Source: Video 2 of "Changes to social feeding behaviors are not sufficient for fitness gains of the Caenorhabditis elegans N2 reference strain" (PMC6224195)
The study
N2 carries laboratory-derived alleles of two genes, npr-1 (a neuropeptide receptor) and glb-5 (a globin), which act in oxygen-sensing circuits. The authors compare N2 with a near isogenic strain, "N2 glb-5, npr-1" (CX12311), that carries the ancestral alleles of both genes from the Hawaiian wild strain CB4856, and study foraging behaviour and fitness while varying environmental oxygen.

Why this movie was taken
It is one of four films (two strains, each at 10% or 21% O2) of animals growing on an agar plate with E. coli OP50 as food. This one shows N2 glb-5, npr-1 at 21% O2 (ambient level). Single panel, greyscale transmitted-light view, no fluorescent marker. The large round patch is presumably the bacterial lawn; it is not labelled. The film covers one generation, about 3 days; frame interval and scale bar are not given, and no clock or strain label is printed, so identity rests on the file name and caption.

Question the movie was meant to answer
Where are the animals relative to the food and to each other over one generation at this oxygen level, and how do they move?

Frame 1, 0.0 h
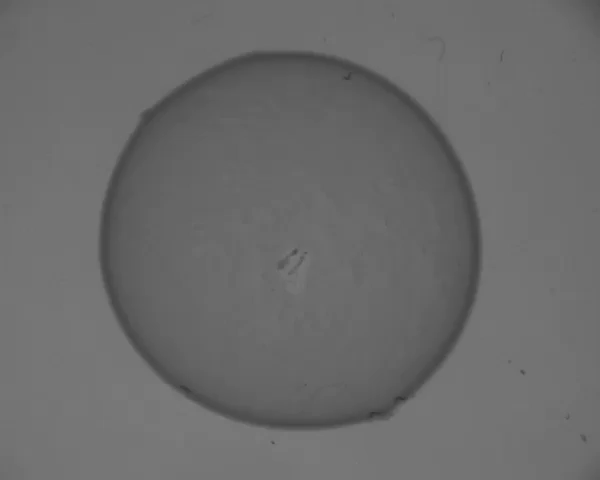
The system is a small founding population of C. elegans on a lawn of OP50, which is both its food and a source of local oxygen gradients. The bacteria consume oxygen, most strongly where they are thickest, and here that is probably the rim, which blocks the most light. From other work, the oxygen-sensing neurons URX, AQR and PQR detect rising O2 through soluble guanylate cyclases, URX drives the RMG interneuron, and the high-activity N2 form of NPR-1 damps RMG output (PMC4440410); GLB-5 tunes the sensors' response. The ancestral low-activity form of NPR-1 leaves that circuit responsive, so at 21% O2 such animals typically move fast, gather at the thick border and clump. The film tests whether this strain does so over a generation, and whether that alters its use of the food.

At the start the lawn looks nearly intact and largely ungrazed, with no clump of animals. About four curved dark bodies, probably the founders, lie singly: three at the lower border and one inside the upper margin. Each is roughly a twentieth of the lawn's diameter long, too small here to stage. Other dark marks lie on bare agar and could be worms or debris. The paired central marks, beside a paler patch, could be transferred material or disturbed bacteria. One still frame cannot show movement, and so few bodies cannot establish a border preference.

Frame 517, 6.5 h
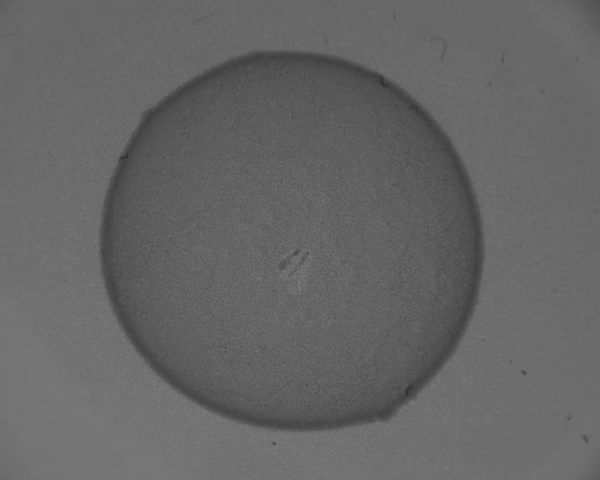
The few founders are roaming and repeatedly returning to the edge of the food. In successive views the three or four visible bodies lie at different points on or just inside the rim, with none resolved near the centre, which strengthens the border preference one frame could not establish. Fine winding tracks do cross the interior, first on one side by about 1 h and then across the lower lawn by 3 h, so animals also make excursions inward. This fits an active oxygen-sensing circuit favouring the thick rim, where bacterial respiration should lower O2, though thicker food or mechanical cues could also hold them there. Sampling is too sparse to give speed.

The animals remain mostly separate, perhaps because so few rarely meet. The lawn keeps its outline, with no obvious depletion. The late fine mottling extends over bare agar, so it is probably condensation and not grazing. The dark marks on bare agar noted earlier have mostly stayed fixed, so they are probably debris rather than worms.

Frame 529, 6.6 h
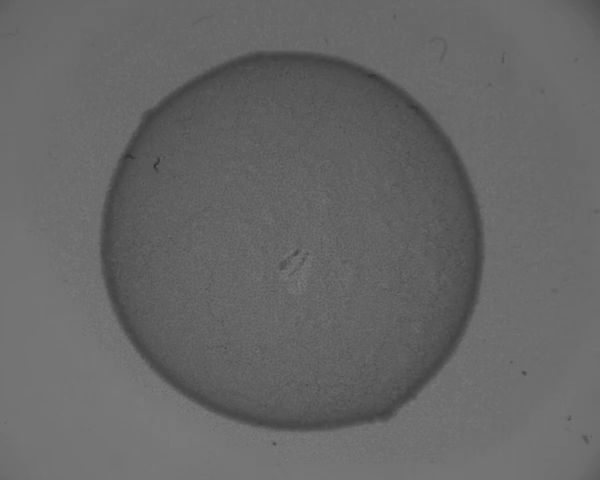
The founders keep moving between the thick rim and the adjoining lawn. One animal now lies clearly inside the left border, its body bent in a crawling posture, with another on the rim close by. The animal previously at the lower right border is no longer visible there, while the one on the upper right rim lies slightly further along the edge. Identities cannot be followed across the gap, so the inner worm could have come from the left rim or from elsewhere.

This fits a border preference interrupted by short inward trips, probably because the oxygen-sensing circuit still promotes roaming at 21% O2, although ordinary food searching would look similar. The two neighbours do not touch, so this is not clumping.

The lawn shows no new depletion. The mottling has retreated across the bare agar within minutes, too fast for bacterial growth or grazing, which strengthens the condensation reading.

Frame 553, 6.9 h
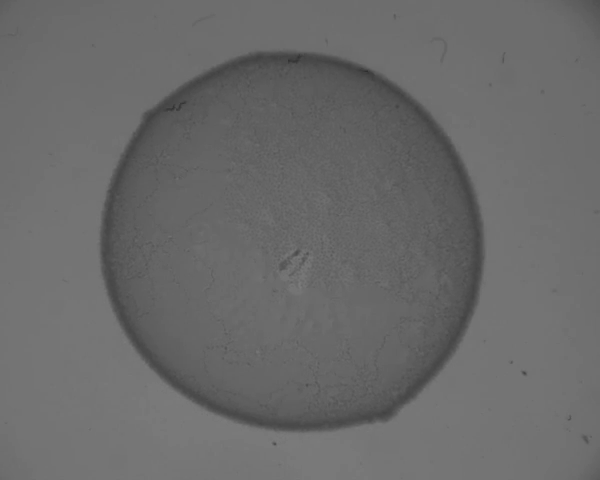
Two of the founders now lie side by side just inside the upper left rim, close enough that they may be touching. A pair sat near the left rim at the start of the interval and another, still slightly apart, near this place midway. If these are the same two animals, they travelled along the border together and drew closer. The ancestral npr-1 allele probably favours such pairing by leaving the RMG circuit responsive, but two worms following the same edge could also meet by chance, so this is at most a possible first sign of aggregation.

The other two animals remain single on the upper rim at shifted positions, so all four visible worms are at or near the border, again fitting a preference for thick, probably oxygen-poor food.

As the condensation clears from the lower left, winding tracks reappear across the lawn. They were probably hidden rather than newly made, and they show that inward foraging has been more extensive than the animals' positions suggest. No broad depletion is visible.

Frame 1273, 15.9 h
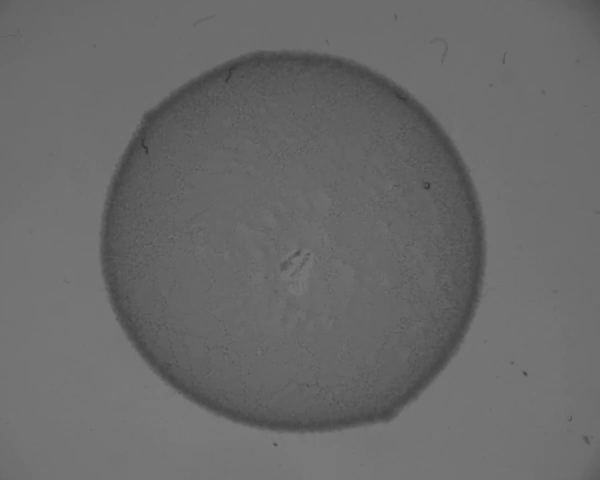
The founders keep patrolling the border, and their pairings are brief. The two that lay together at 6.9 h have separated by 8.4 h, when all four visible worms are spread around the rim. Two lie close together again at the top by 9.9 h and two at the left by 12.9 h, but all four are apart by 14.4 h. This weakens the idea that the earlier pair was the start of a stable clump. With so few animals, attraction and chance meetings on a shared edge remain hard to separate.

More than nine in ten worm positions are on or just inside the rim, strengthening the border preference. The exceptions are short trips: at 14.3 h one animal is out on bare agar just beyond the lower left edge, and a small ring-like body now lies inside the right side, probably a worm tightly coiled, perhaps in a sharp turn.

The lawn's rim has broadened and darkened, probably through bacterial growth, which would deepen the local oxygen drop and add food there. The worms are only slightly longer than at the start, about a tenth at most. That is too little for young larvae on abundant food, so they are probably near adult size already. Their grazing has not visibly thinned the lawn.

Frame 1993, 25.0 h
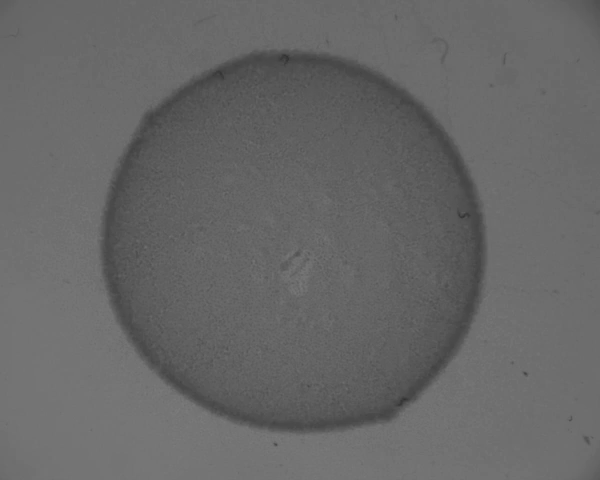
The four founders keep circulating around the thick border, with occasional trips off the food, and no lasting group forms. Two lie near each other on the left at 18.9 h and two at the upper left at 20.4 h, but neither arrangement persists, and by 25.0 h two are spaced along the top and two along the right side. Continued roaming fits an oxygen circuit still active at 21% O2, although repeated foraging along rich food would give similar positions.

The coiled body inside the right side has gone by 17.4 h, while four worms remain visible on the lawn, supporting its reading as a worm in a turn.

Single worms are caught on bare agar, far beyond the lower right edge at 19.4 h and beyond the right edge at 22.3 h, and by 20.4 h a fine winding track runs out from the right rim. Such trips are brief and rare, as the border holds almost nine in ten worm positions. One animal is also well inside the lower lawn at 24.7 h.

Interior tracks and pale patches fade at 25.0 h, but so do marks off the lawn, so returning condensation is likelier than bacterial regrowth. No eggs or larvae are resolved.

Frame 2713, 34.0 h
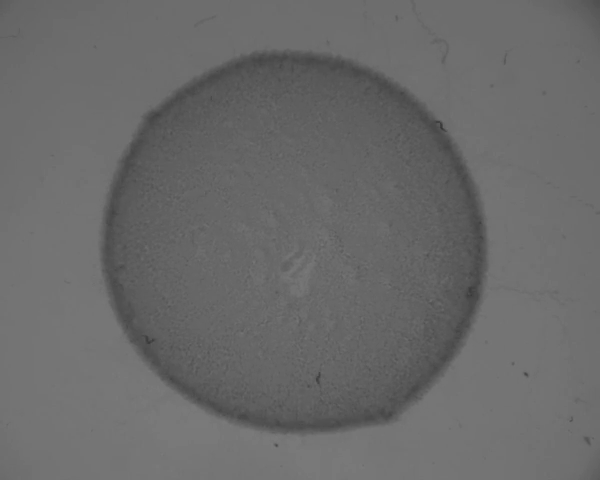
The founders still roam mainly around the rim, but they now leave it more often, both inward and off the food. One worm is on bare agar beyond the lower left edge at 25.05 h and one farther out there at 25.3 h; others are beyond the right edge at 27.3 and 29.7 h, above the lawn at 28.1 h, and off the lower left and lower right at 32.8 and 33.1 h. Inside the food, one lies well within the upper left lawn at about 32.5 h and another crawls in the lower interior at 34.0 h, while the other three keep to the border, one straddling its outer edge. Oxygen need not be the only drive: the ancestral circuit probably favours the thick rim, while food searching and, in egg-laying adults, a changed drive to roam may carry worms away.

From 29.5 h winding tracks off the upper right border show more clearly on bare agar, as such excursions should leave, although some may have been veiled by condensation. The return of the pale interior patches by 26.5 h supports that veil rather than bacterial regrowth.

The animals no longer grow measurably in length, so they are probably adults. An elongated body on the lower right rim at 28.0 h could be two worms touching, but no clump lasts. The compact ring on the right rim at 34.0 h is probably a coiled worm. Grazing still has not visibly thinned the lawn, and no progeny are resolved.

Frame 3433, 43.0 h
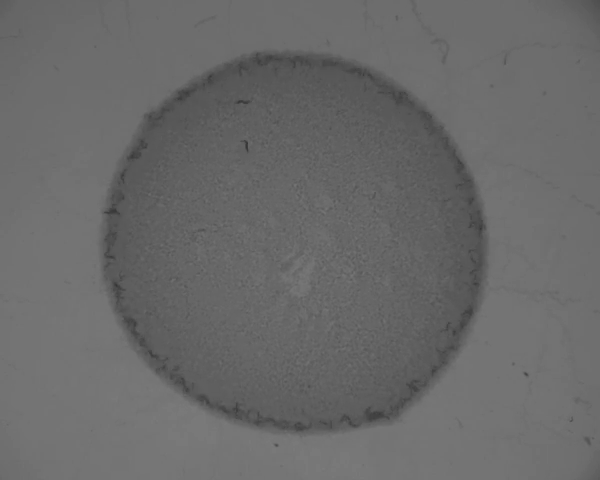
A new generation has come into view and settled almost entirely along the border. From about 36 to 37 h many small, thin bodies appear on the lower and left rim, and by 43 h they line nearly the whole circumference, denser in places. Their gradual appearance suggests larvae hatched earlier and have grown large enough to resolve. So many progeny this soon fits founders that were L4s or young adults at the start.

Larvae packing the rim while the interior stays nearly empty strongly supports the border preference. The ancestral oxygen circuit probably holds them where respiration lowers O2. The denser patches could be early clumps, but crowding on a narrow edge would look similar.

The larger founders are now often inside the lawn, with two at upper left at 43 h, perhaps because ageing, egg laying or crowding alters their foraging. New tracks on bare agar show some animals still leave. The rim's dark band looks broken and has lost roughly a tenth or more of its density since 34 h, while the interior has not, which points to early grazing.

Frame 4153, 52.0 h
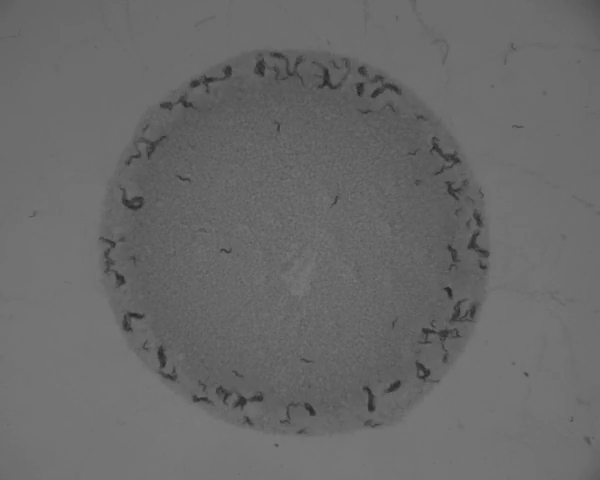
The growing progeny are now eating away the thick border and gathering into clumps. Until about 46 h they line the edge almost continuously. From 47.5 h a paler strip opens outside them, and by 52 h it is a broad ring around most of the lawn, with animals spread across it and along its inner boundary. This supports the early grazing suspected at 43 h: the cohort has probably stripped the dense rim and is following the retreating edge of thick food inward.

The animals had more space as the ring widened, yet they drew into knots of touching bodies with empty gaps between, so crowding alone no longer explains the dense patches well. The ancestral npr-1 circuit probably promotes this clumping. Thinner bacteria should respire less and let local O2 rise, while packed worms can lower it themselves; patchy leftover food could also gather them.

About seven single animals lie in the interior at 52 h, more than the four founders, so some progeny forage there too. A few are off the food.

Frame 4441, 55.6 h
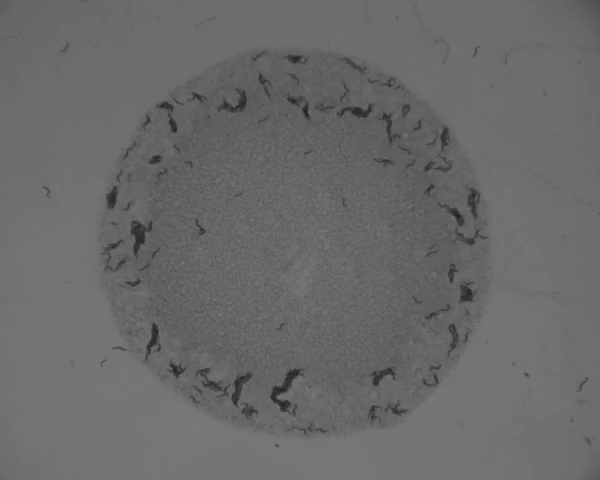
The progeny are feeding as shifting groups and pushing the thick-food edge inward. The thinned ring widens steadily, most clearly along the top and bottom, and by 55.6 h many of the largest clumps lie against its inner boundary. The clumps themselves are short-lived: between samples about half an hour apart, knots appear, stretch into cords and vanish from one place while others form elsewhere. Animals therefore probably keep joining, leaving and travelling together, as in the moving aggregates described in other work on npr-1 mutants.

Several clumps are now thicker and darker, partly because the worms are growing. That they bunch within the ring while much of it stays empty strengthens the case for attraction beyond edge crowding, probably through the RMG circuit at 21% O2. Leftover food could still contribute, and oxygen is not measured here.

Only a few single worms cross the untouched interior and a few roam bare agar, so plentiful central food alone does not draw the cohort inward.

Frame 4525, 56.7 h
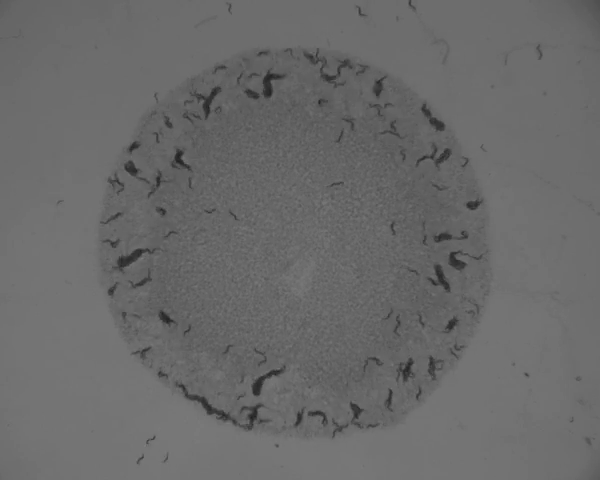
The progeny reshape their feeding groups much faster than they deplete the lawn. The inner boundary of thick food keeps creeping in at about the same pace as before, roughly 3% of the lawn's radius in this hour, while clumps rearrange within minutes. Near the bottom, two neighbouring clumps link into an arch at about 56.1 h, then give way to one compact, slanting body with worms protruding toward the thick food. A clump on the left also stays near one place throughout. Some gatherings therefore last about an hour, even as their shape, and probably their membership, changes.

From 56.3 to 56.7 h, scattered animals along the lower left outer edge draw together into a long cord of bodies. It lies on the outer side of the thinned ring, so worms also group away from the thick-food front. That fits mutual attraction through the ancestral RMG circuit, though leftover bacteria or edge-following could contribute. Single worms still enter the interior or roam off the food, showing that foraging and grouping continue side by side.

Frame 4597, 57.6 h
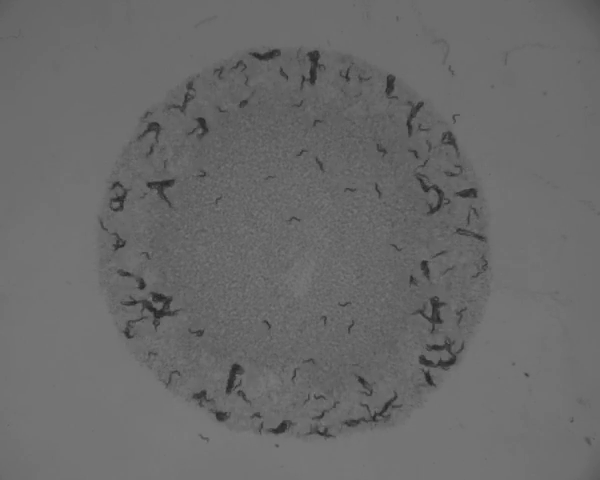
The progeny keep dissolving and rebuilding their groups within minutes, while the food boundary keeps its slow advance, about 3 to 4% of the lawn's radius per hour. The long cord along the lower left edge has already broken into scattered knots and single worms by about 56.8 h, so it was a passing alignment. On the lower right, by contrast, a stretched group spans the thinned ring at 57.3 h, stays near that place at 57.4 h, and has become stacked bands of bodies by 57.6 h. Membership cannot be followed, but such uneven lifetimes suggest a balance: the ancestral RMG circuit probably promotes contact, while a continuing drive to move at 21% O2 and feed pulls groups apart.

At 57.6 h about a dozen single worms cross the thick interior, roughly twice as many as at most recent times, while few remain off the food. This may be a brief fluctuation or the start of wider foraging as the ring's food runs down; one sample cannot decide. Most of the cohort still stays in the ring.

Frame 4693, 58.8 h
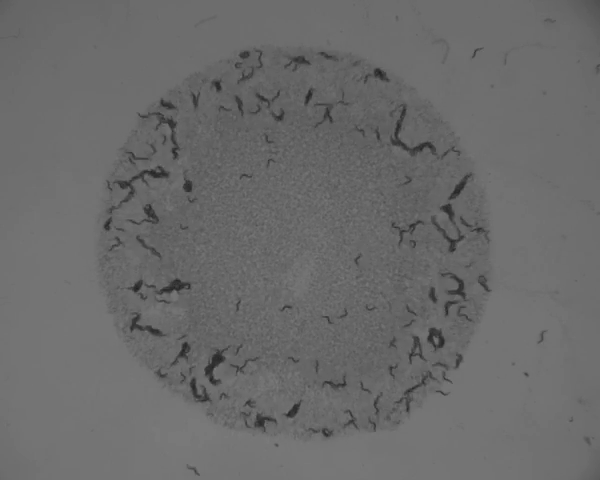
The progeny keep two kinds of gathering going at once, some lasting at a site and others scattering within minutes. Near the lower left front of thick food, bodies stay bunched for most of the hour, changing from a branching knot to a compact bar by 58.0 h, a U by 58.4 h and two neighbouring knots by 58.8 h. Below it, a second group splits into small pieces, then re-forms as a loop and finally as a compact body. Animals probably leave and join while the site itself holds them, through contact attraction in the ancestral RMG circuit, rich food at the front, or both. Paler patches beside the first group suggest local grazing.

The thick-food front has moved inward by about 4 to 5% of the lawn's radius, a little faster than before, and worms now sit deeper at the top and left.

The number of worms in the inner lawn does not fall back. It varies around ten, between about eight and fifteen, against six or seven during 55.5 to 57.4 h. The dozen at 57.6 h was therefore probably part of a modest, lasting rise in inward foraging as the ring's food thins. Numbers on bare agar rise and fall, as expected from brief excursions.

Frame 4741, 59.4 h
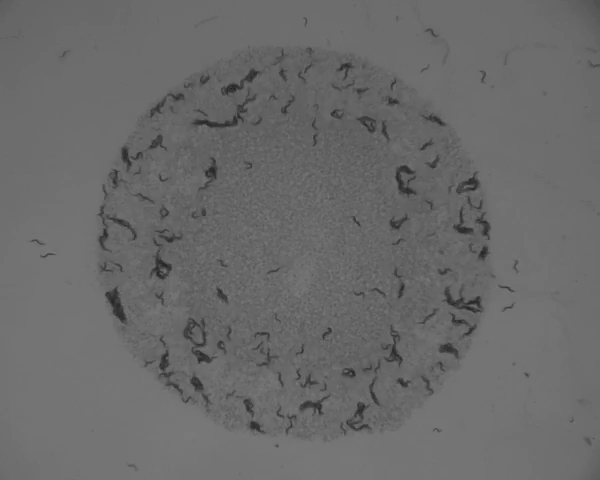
The progeny hold a few gathering sites while the rest of the ring keeps reshuffling. At the left front of thick food, one clump stays near the same place throughout, passing from a bent bar to a compact knot and then a small loop. At the lower left front, another goes from a slanting bar to a dense oval by 59.1 h and opens into a hollow ring by 59.4 h. Worms probably circulate and leave while contact attraction through the ancestral RMG circuit, richer food, or both keep the site occupied.

A third group settles against the outer left edge and has condensed into a thick wedge by 59.4 h, again away from the food front, which supports attraction between animals over food alone.

Roughly a dozen worms are on bare agar at 59.4 h, against three or four shortly before, some loosely near one another just off the edge. Roaming at 21% O2 probably drives such trips, but one sample cannot show sustained departure. The thick-food front barely moves.

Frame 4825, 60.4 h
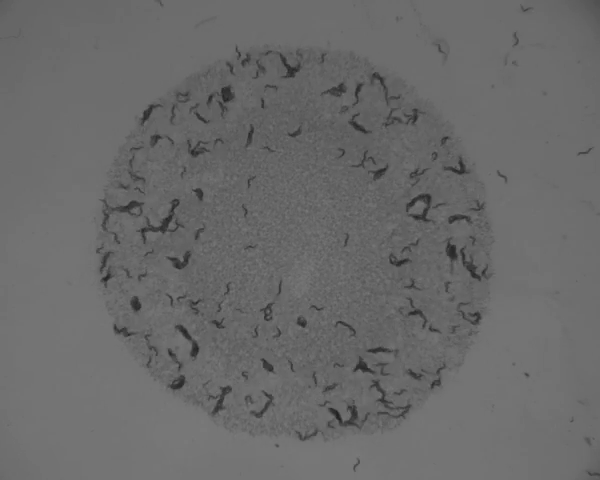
The progeny keep gathering at two sites on the food front and are also spreading farther into the thick core, while most other groups stay unstable. At the left front a clump is present through the hour, passing through a bar, a compact knot and a V-shaped body that ends somewhat nearer the centre. This could be one group, held by the ancestral RMG circuit, following the food edge as it eats. But the front as a whole advances only slowly, and membership cannot be followed between samples, so worms leaving and re-forming a clump a little deeper would look the same.

The lower left front also stays occupied. Its ring closes into a bar, opens into a branching network by 59.7 h, then condenses to a bent bar by 60.4 h, presumably as worms join and leave. The wedge at the outer left edge breaks up by 59.7 h, so contact alone need not hold a group there.

Fewer worms are on bare agar than at 59.4 h, so that rise was not a sustained departure. Inside the lawn, by contrast, singles and a small knot keep accumulating, especially in the lower thick food: around two dozen bodies lie in the inner part of the patch by 60.4 h, about twice the number an hour and a half before. Most of the cohort still stays in the ring.

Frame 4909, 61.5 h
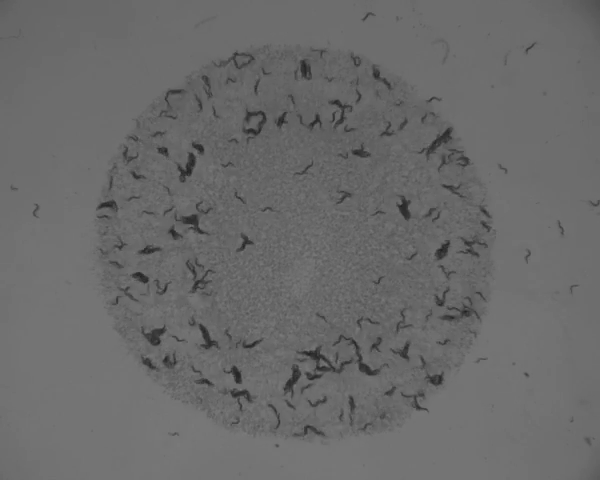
The progeny keep one feeding site occupied while abandoning another, so groups last only where arrivals balance departures. At the lower left front of thick food, worms stay gathered all hour: the bent bar becomes a round knot, stretches into a cord at 61.0 h, thickens into a V by 61.3 h and ends as a bar. The site held, but probably not the same animals.

The V-shaped clump at the left front, by contrast, has gone from its place by 60.6 h, although new knots later form near that front. That favours turnover at the site over one group steadily eating its way inward.

At the lower front, a long cord seen at 60.8 h breaks up by 61.0 h, then a larger branching network assembles there between 61.3 and 61.5 h. Joining this fast, while the food edge barely moves, fits contact attraction through the ancestral RMG circuit, although richer food may favour the place. Single worms still cross the interior, and about ten are off the food at 61.5 h, within recent fluctuation.

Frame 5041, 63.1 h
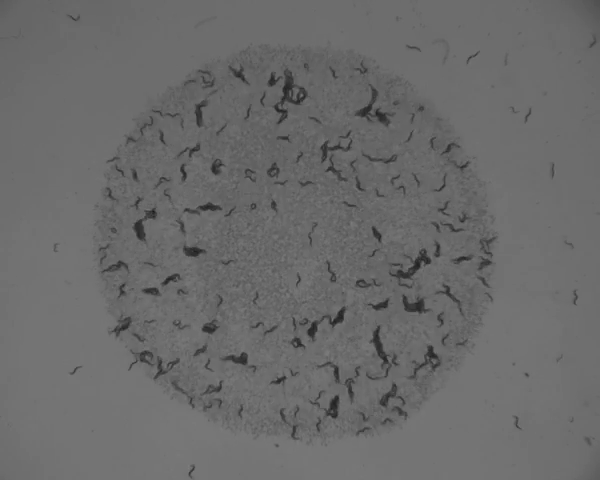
The progeny are now eating into the core of thick food noticeably faster than in the previous few hours. At the top, the innermost groups and scattered worms lie well deeper by 63.1 h than at 61.5 h, with a smaller shift at the lower right, so the untouched core has shrunk. Larger animals probably eat more, and as the core shrinks, its remaining edge is shared by the same large cohort.

The gathering at the lower front stays occupied while its form turns over: the network becomes a chain along the food edge at 61.8 h, an arch at 62.0 h, separate knots at 62.3 h, another arch at 62.6 h, and by 63.1 h short bars set further inward. Worms probably keep joining and leaving, drawn by contact through the ancestral RMG circuit and by richer food as the edge retreats.

By 62.9 to 63.1 h more animals lie singly or in small knots, some tightly coiled, perhaps turning. Depleted food may favour searching, but grouping has fluctuated this way before. About a dozen roam off the food, within the usual range.

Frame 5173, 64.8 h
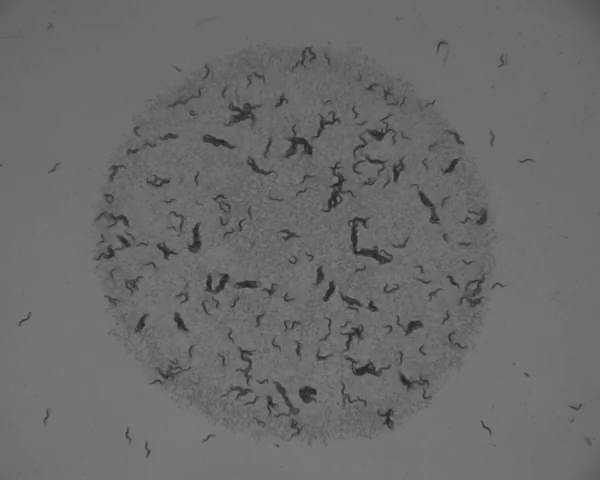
The progeny now feed and group across most of the lawn, and only a shrinking central core of thick food is left. The edge of that core has retreated from a little over half of the lawn's radius at 63.1 h to under half by 64.8 h, and worms and clumps lie close around the middle. The centre itself is still almost as dense as before grazing began, so what has reached it is the animals, not yet the depletion. The front now advances about twice as fast as before 61 h, partly because the same large, growing cohort shares an ever shorter edge.

A gathering on the right shows the advance: it goes from a thick bar at 63.4 to 63.7 h to a hollow ring at 64.0 h, a bent cord, an arch and finally an L, ending roughly a tenth of the lawn's width nearer the centre. Worms probably join and leave while food draws the group inward and contact attraction through the ancestral RMG circuit keeps it together.

Food is not the whole story, because animals still bunch at the outer left edge from 64.0 h onward. Many others are dispersed singly. About a dozen remain off the food, so depletion has not yet triggered mass departure.

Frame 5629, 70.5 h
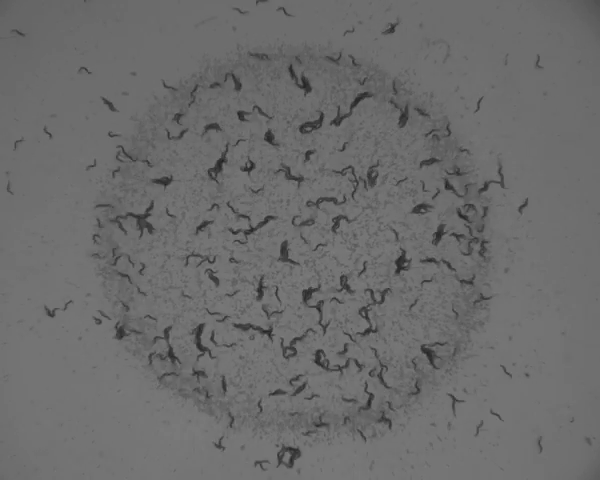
The progeny have eaten through the last dense food, and many now search more widely. From 65.7 to 67.6 h the biggest cords and arches lie in the central part of the lawn, around the last of the thick core, which is gone by about 68 h. By 70.5 h the centre lets through nearly as much light as bare agar, and the worms are spread over the whole patch as singles and short knots. The border's darker band has kept about the same density since 60 h, roughly a third of its original value, so it is probably leftover food made conspicuous by central depletion rather than regrowth.

With no food front to concentrate them, worms probably hold together less well in one place. Thinner bacteria should also consume less oxygen, favouring roaming at 21% O2; in other work tonic O2 signalling makes animals leave depleting patches more often (PMC4440410). Hunger could do the same.

At least two dozen worms are now off the food, about twice the earlier number. Several bunch just below the lawn at 69.5 h, and a compact ring of bodies lies there at 70.5 h, so grouping can occur without thick food. Most animals still remain on the lawn.

From about 66 h tiny specks multiply on the bare agar, from almost none to several dozen. About three in four have changed place within minutes by 70 h, so they are probably eggs and newly hatched larvae: the progeny are becoming parents.

